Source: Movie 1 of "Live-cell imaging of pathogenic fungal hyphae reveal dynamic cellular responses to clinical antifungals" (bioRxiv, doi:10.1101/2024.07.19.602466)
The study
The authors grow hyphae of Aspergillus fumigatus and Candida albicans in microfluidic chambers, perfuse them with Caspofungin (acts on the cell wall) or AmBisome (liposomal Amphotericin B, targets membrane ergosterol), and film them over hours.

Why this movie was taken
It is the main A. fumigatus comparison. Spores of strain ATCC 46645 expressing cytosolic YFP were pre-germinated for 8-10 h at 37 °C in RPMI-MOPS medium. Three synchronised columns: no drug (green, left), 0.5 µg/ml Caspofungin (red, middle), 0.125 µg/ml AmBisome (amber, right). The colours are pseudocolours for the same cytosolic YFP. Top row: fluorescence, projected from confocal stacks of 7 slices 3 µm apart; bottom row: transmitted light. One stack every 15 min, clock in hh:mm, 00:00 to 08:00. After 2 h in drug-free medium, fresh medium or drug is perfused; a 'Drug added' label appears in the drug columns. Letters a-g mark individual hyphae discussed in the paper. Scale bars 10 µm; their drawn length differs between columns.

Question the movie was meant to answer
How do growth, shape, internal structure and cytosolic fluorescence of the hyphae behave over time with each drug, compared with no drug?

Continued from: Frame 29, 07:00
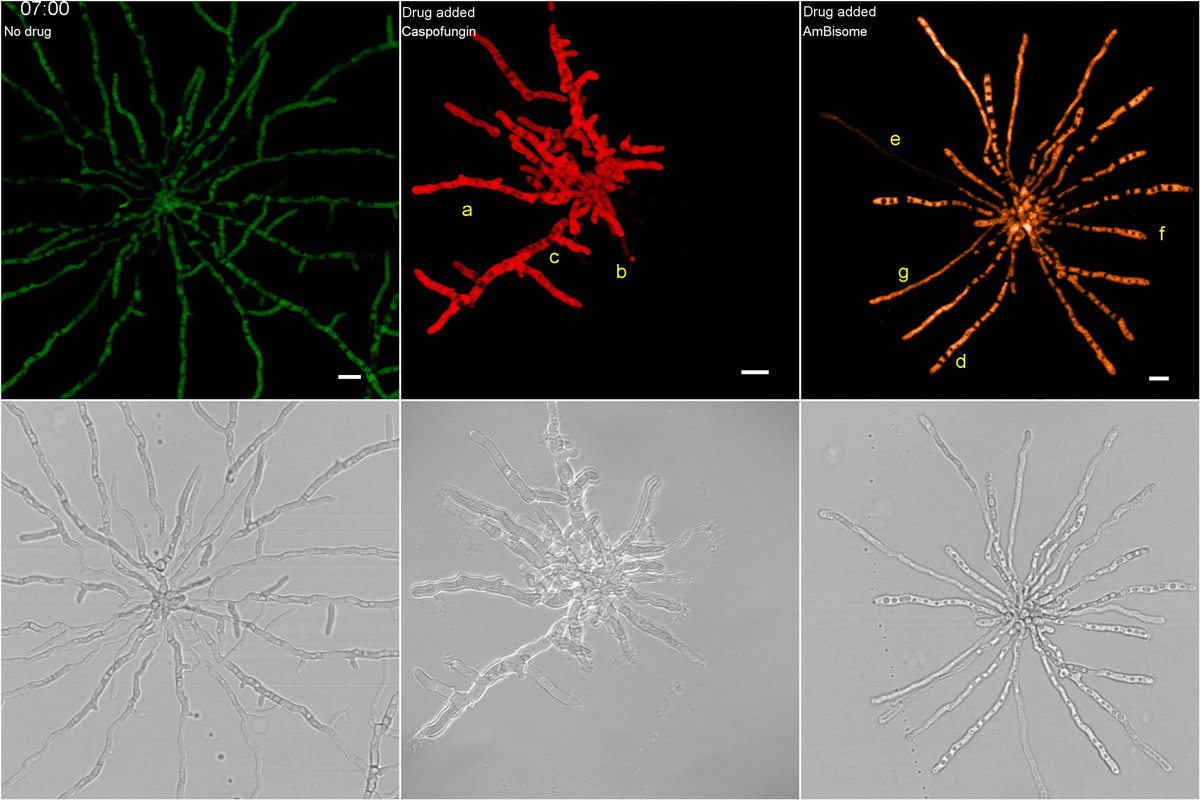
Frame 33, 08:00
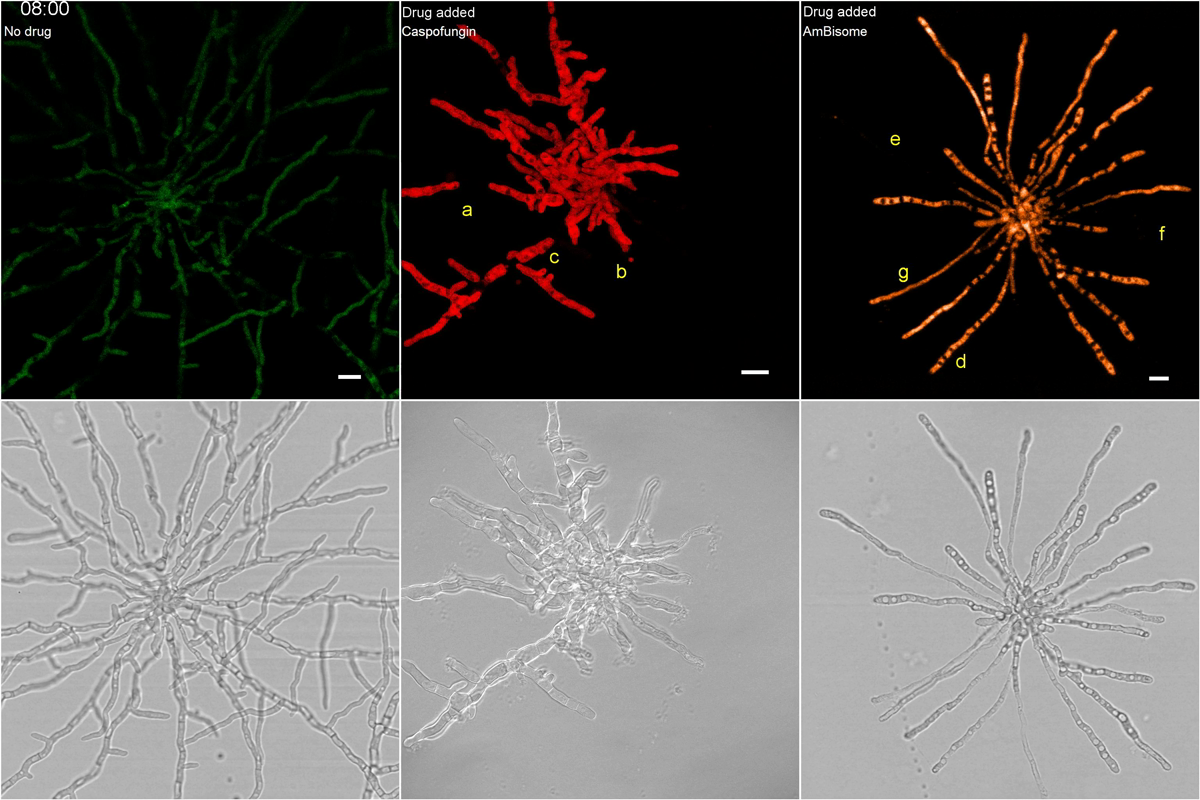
Under caspofungin the hyphal network breaks into separate living islands, most of them still growing. By 07:15, c loses the segment joining its main axis to a side branch. By 07:30, a loses a middle compartment and c loses small branches nearer the colony; c splits again by 07:45. The flanking pieces stay bright with sharp ends, so plugged septa probably confine each failure. In c's apical tube the internal tip advances another 10 µm or so and reaches the old burst site. The sprout from b's base lengthens about 6 µm toward the apical bead. It is broader than the dead tube, so it probably grows beside or over it rather than inside.

With AmBisome, e almost vanishes. The lower hypha at f loses its distal part by 07:30 but stays bright behind a sharp edge, so septa probably confine some of these losses too. The hypha above f passes from islands to even YFP by 07:45, while g and others that evened earlier keep their YFP. Evenness therefore does not lead quickly to loss. No tip resumes growth.

Control hyphae elongate and branch while their YFP dims through the hour, most steeply at 08:00. With growing tips and persisting outlines, focus drift or growth out of the imaged depth is likelier than leakage.

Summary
*Aspergillus fumigatus* hyphae extend by building wall at turgor-driven apices, while septa divide the tube behind. From 00:00 to 02:00, all three colonies grow at their tips; the caspofungin colony starts younger but outpaces the control by 02:00. Without drug, the faster tips speed up from about 2–4 to 5–8 µm per 15 min, and lateral branching becomes profuse after 06:00.

Caspofungin, which blocks glucan synthase, allows growth for about an hour. From 03:15, single compartments abruptly lose YFP, leaving debris, probably because weakened wall bursts. Some, such as a, start refilling by 03:30 and later extend again. Sharp ends on surviving cytoplasm suggest plugged septa. From these, new tips grow inside emptied tubes (c) or sprout outside them, so by 08:00 the network is living islands and a crowded centre.

AmBisome, which targets ergosterol, stops tips by about 02:15. Cytoplasm breaks into bright islands by 03:00–04:00. Some hyphae then become even, of which e fades after 06:00 while g and others stay bright; f and several more go dark abruptly from 06:30, straight from the vacuolated state. No arrested tip resumes, although wall outlines persist.

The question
The movie answers this partly. Responses are clearly distinct: sustained extension and branching without drug (02:00, 04:00, 06:00); local, repeated lysis with refilling and regrowth under caspofungin (04:00, 06:00, 08:00); and lasting arrest, granular interiors and later YFP loss in some hyphae with AmBisome (04:00, 06:00, 08:00). Vacuolar gaps also occur without drug, so only their sharp increase suggests drug injury.

It shows one colony per condition at one dose, and the caspofungin colony began younger. Growth steps about double at the hour marks from 01:00 to at least 06:00 in the control, and before arrest with AmBisome, but not consistently under caspofungin. Recording gaps are the likely reason, so hourly rates cannot be compared directly between columns. Progressive control dimming from about 07:00, probably focus drift, limits intensity comparisons. YFP cannot establish death, and the vacuole and leakage explanations remain inferred.

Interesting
1. Losses stop at sharp boundaries under both drugs, including the lower-right hypha and the lower one at f with AmBisome, yet only caspofungin fragments regrow. Septal plugging may save neighbours in both cases, while amphotericin still blocks their growth. The contrast is clear; the cause is uncertain. Mutants without Woronin bodies are more sensitive to caspofungin in other work (PMC5345055); filming one with both drugs would test it.

2. Caspofungin-treated hyphae recover by different routes: a refills along its whole tube, c grows new tips forward and backward inside emptied tubes, and b sprouts from its base. Where the septum lies, and whether the wound reseals, may decide which. I am confident the routes differ, less so of the reason. Faster imaging with labelled membrane, septa and polarity proteins could separate them.

3. AmBisome hyphae in one colony take different paths: e becomes even and fades slowly, g is even by 04:00 and still bright at 08:00, f goes dark while vacuolated, and d stays fragmented. Vacuole rupture and plasma-membrane failure may therefore be separate events. The paths are well supported, the mechanism speculative. Vacuole and dead-cell dyes, then washout at each stage, would test which are reversible.

